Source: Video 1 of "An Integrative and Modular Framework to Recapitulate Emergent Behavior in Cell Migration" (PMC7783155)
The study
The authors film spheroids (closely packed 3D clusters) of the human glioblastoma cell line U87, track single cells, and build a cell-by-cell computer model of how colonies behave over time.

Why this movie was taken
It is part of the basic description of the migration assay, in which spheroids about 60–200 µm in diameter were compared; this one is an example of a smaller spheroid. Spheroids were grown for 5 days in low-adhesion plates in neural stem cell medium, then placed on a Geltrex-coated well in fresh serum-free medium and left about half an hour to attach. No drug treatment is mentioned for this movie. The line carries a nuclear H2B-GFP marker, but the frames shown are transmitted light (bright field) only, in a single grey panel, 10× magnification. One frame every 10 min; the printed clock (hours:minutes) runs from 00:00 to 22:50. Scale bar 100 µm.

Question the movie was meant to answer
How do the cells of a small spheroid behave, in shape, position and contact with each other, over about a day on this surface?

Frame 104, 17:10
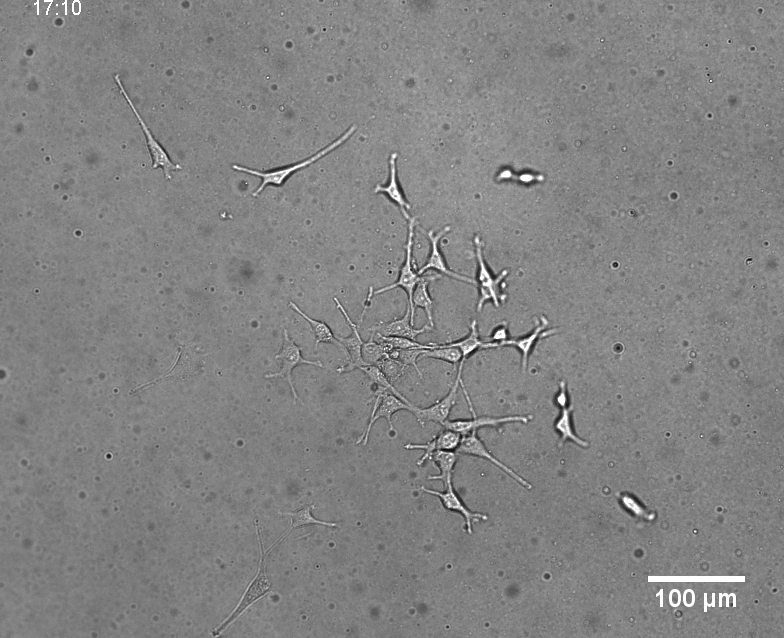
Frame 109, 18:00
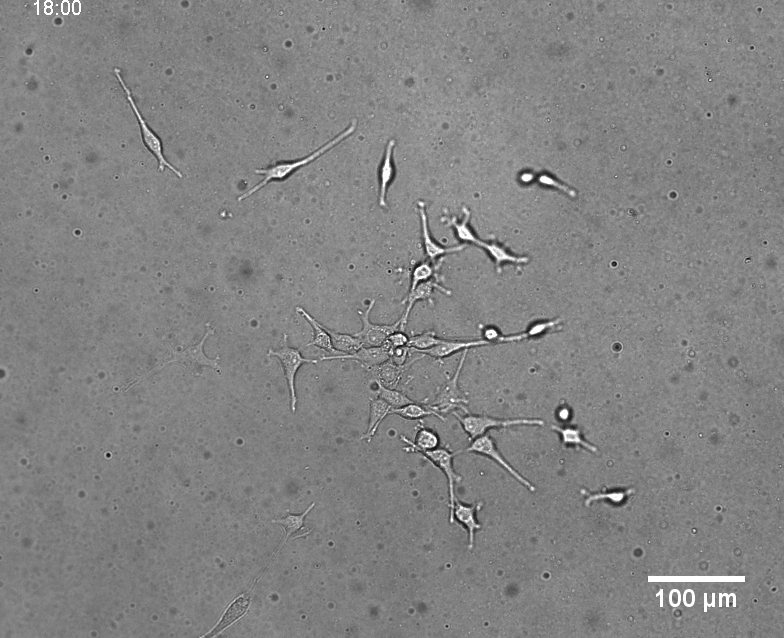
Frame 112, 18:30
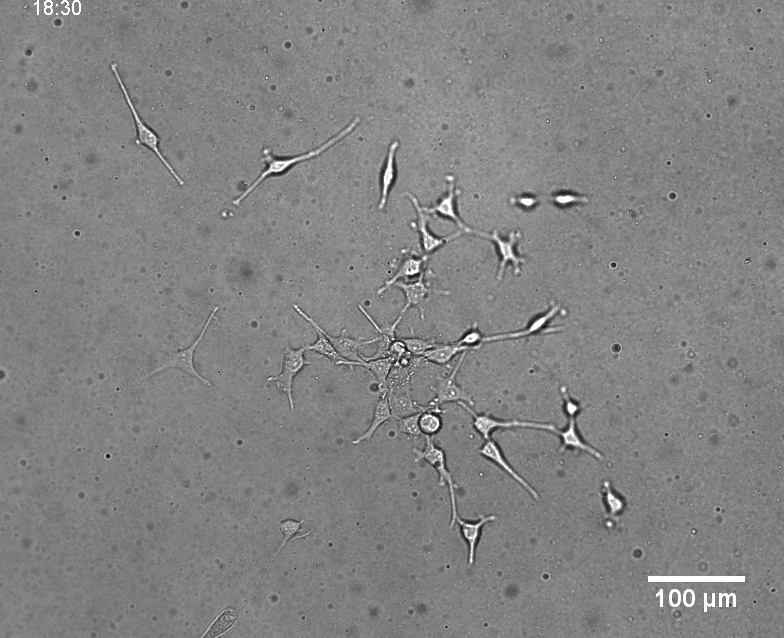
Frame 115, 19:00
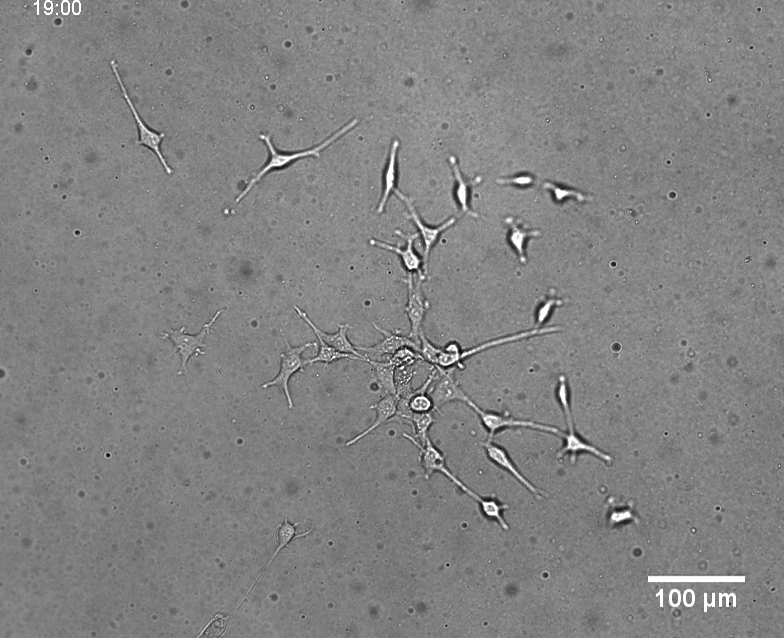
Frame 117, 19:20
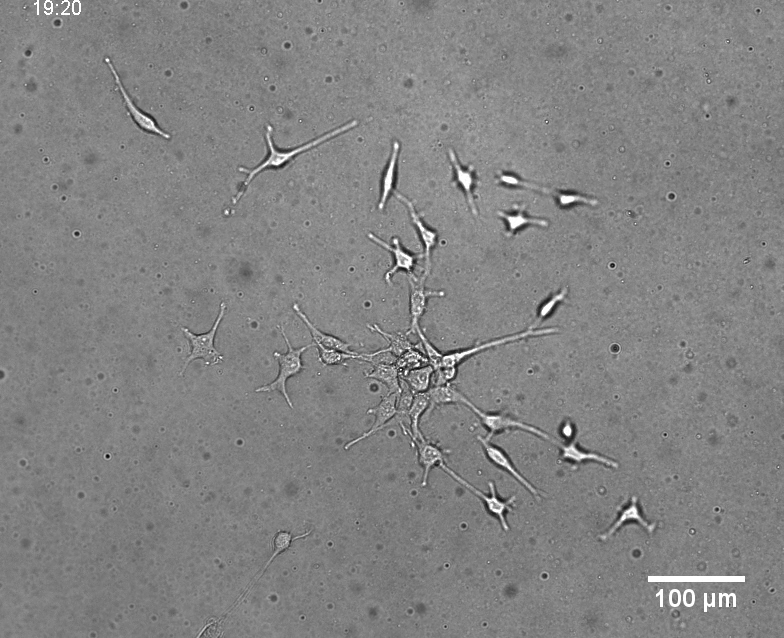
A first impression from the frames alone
A balled-up cell travels backward along a stretched neighbour process to the core, like a bead on a cable. After rounding between its neighbours at about 17:10, a small bright cell appears progressively closer to the core at 17:30, 18:10, 18:30, 18:50 and 19:00, staying compact. My rough estimate is about 50 µm inward in under two hours. Over the same period the process keeps its straight course and its tip stays far out. The notes record the rounding and the later dimming at the base but not this transport. A rounded cell has little visible matrix grip, so the neighbour's surface flow, a contracting tether or its own crawling along the process could move it. Most of the colony is going the other way.

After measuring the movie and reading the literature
Rounded cell reverses along its neighbour's long process
One brain-tumour cell that had moved out of the colony along a stream of neighbours rounded up and came about 50 µm back along a neighbour's long arm; this looks like ordinary migration changing direction, although what moved it was not tested.

The cause of this movement is untested: the movie has no force measurement, membrane label or nuclear channel, and frames are ten minutes apart. The movement itself is clear, in one cell.

Near the end of the movie a small bright cell in the right-hand stream rounds up between two neighbours and returns toward the colony. One body can be followed frame by frame. After drift correction it covers 50 µm in 110 minutes, frames 103-114, with 10 of 11 steps inward. The long process it follows stays extended. Drift does not explain this, nor does the owner's body sliding back, because both bodies are visible together.

The picture of a bead carried along a cable is less secure. The same body had just travelled outward along this stream, 78 µm in two hours, and keeps its identity through the turn. The fast last stretch begins while it is elongated, with protrusions of its own, one facing the core. The outer cell moves outward meanwhile, so the process is no one-way conveyor. The mean speed, 0.45 µm/min, is below the 1-5 µm/min reported for actin retrograde flow, though slipping contact could reconcile them. The distance is ordinary: the authors' isolated-cell diffusion coefficient predicts about 53 µm in one dimension.

Some evidence points the other way. Between frames 104 and 110, two of three tracked neighbours also move inward, and the bead is no nearer the process-owner at the end than at the start. One of these neighbours touches the bead by a process, so pulling is plausible. However, their steps are only weakly correlated early (0.33 and 0.42, six steps each) and negatively overall, and the candidate puller turns outward before the bead's fastest approach ends. The cell is also nearly round for part of the trip, which crawling does not readily explain.

No rounded traveller was found in sampled frames of three other movies. In one of them, Video 4, two spindle-shaped cells run coreward along a long cable, perhaps along their own leading processes.

The paper reports re-clustering and mechanical pulling but not this event; Figures 1, 2 and 5 and the supplement text were examined. Contact-dependent glioma migration is known. My inference for this single cell is reversible migration along a neighbour, possibly with early stream retraction (about 65%). The unshown nuclear images could settle identity; faster membrane and actin imaging could settle the force.

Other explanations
1. Pulling by a contracting neighbour or tether as main driver (about 0.25). For: the upper inner cell touches the bead by a process at f105-107, a faint line runs from it at f109, and it recedes 56 µm over f104-110. A lower-right rounded cell appears tethered to its neighbour and comes back at f108-110 and f116-118. Against: the puller stops at about f110 and moves outward (16.6 to 30.4 µm, f112-114) while the bead moves fastest inward; step correlations are weak early and negative overall.

2. Retrograde surface flow of the process (about 0.06). For: direction, and 1.0 µm/min at f111-114 touches the lower edge of reported flow. Against: flow is 1-5 µm/min, about 2.5 in HeLa, against 0.45 on average and 0.24 early; the outer cell goes the other way. Flow was not measured, and slipping contact keeps this possible.

3. The process-owner's own body sliding back (about 0.02). Both bodies are visible together through f104-114.

4. Different cells rounding in turn (about 0.01). One continuous body in every frame; the nuclear channel is unavailable to confirm.

5. Drift or focus artefact (below 0.01). Drift at most about 2.5 px against 48 px of travel. Defocus exaggerates the brightness of right-hand cells, so bright is not proof of round.

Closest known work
Nearest: PMC7783155, the source (opened). Same cells and assay; reports return to the colony and mechanical interaction. Left as new: one cell, rounded for part of its return, retracing its outward route along a neighbour's process.

PMC10937189 (opened by keyword): pediatric glioma spheroids linked by filamentous N-cadherin contacts; cells migrate over neural cells and leaders and followers exchange position. Same kind of contact-dependent migration; no rounded reversing cell in the passages read.

PMC2518865 (opened by keyword): viral particles carried inward along protrusions by actin retrograde flow at about 2.2 µm/min. Same geometry as the bead idea; a passive 55 nm particle, not a cell, and faster.

PMC4607978 (opened by keyword): PC3 cells and clusters aggregate through protrusions over days at about 1 µm/h. Different cell and scale.

Not opened, search results only: PMC2766073 (chain migration of granule neurons); PMC10684558 and PMC9277150 (glioma microtubes).

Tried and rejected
Bright-blob segmentation merged the bead with the base cell after f114, so later positions were dropped. Surface flow was not measurable: 1-5 µm/min would move features 10-50 µm per frame. The step-correlation test for pulling was inconclusive, and lagged correlations scattered between -0.63 and 0.51 with 6-9 points, so none is used. The process end is obscured by the outer cell before about f112; I claim only no large retraction. Which cell owns the process is clear from about f107 and less so earlier. Identity before f87 and after f115 is not relied on. Nine literature searches returned no description of a rounded glioma cell reversing along a neighbour's process; they cover titles and abstracts only.

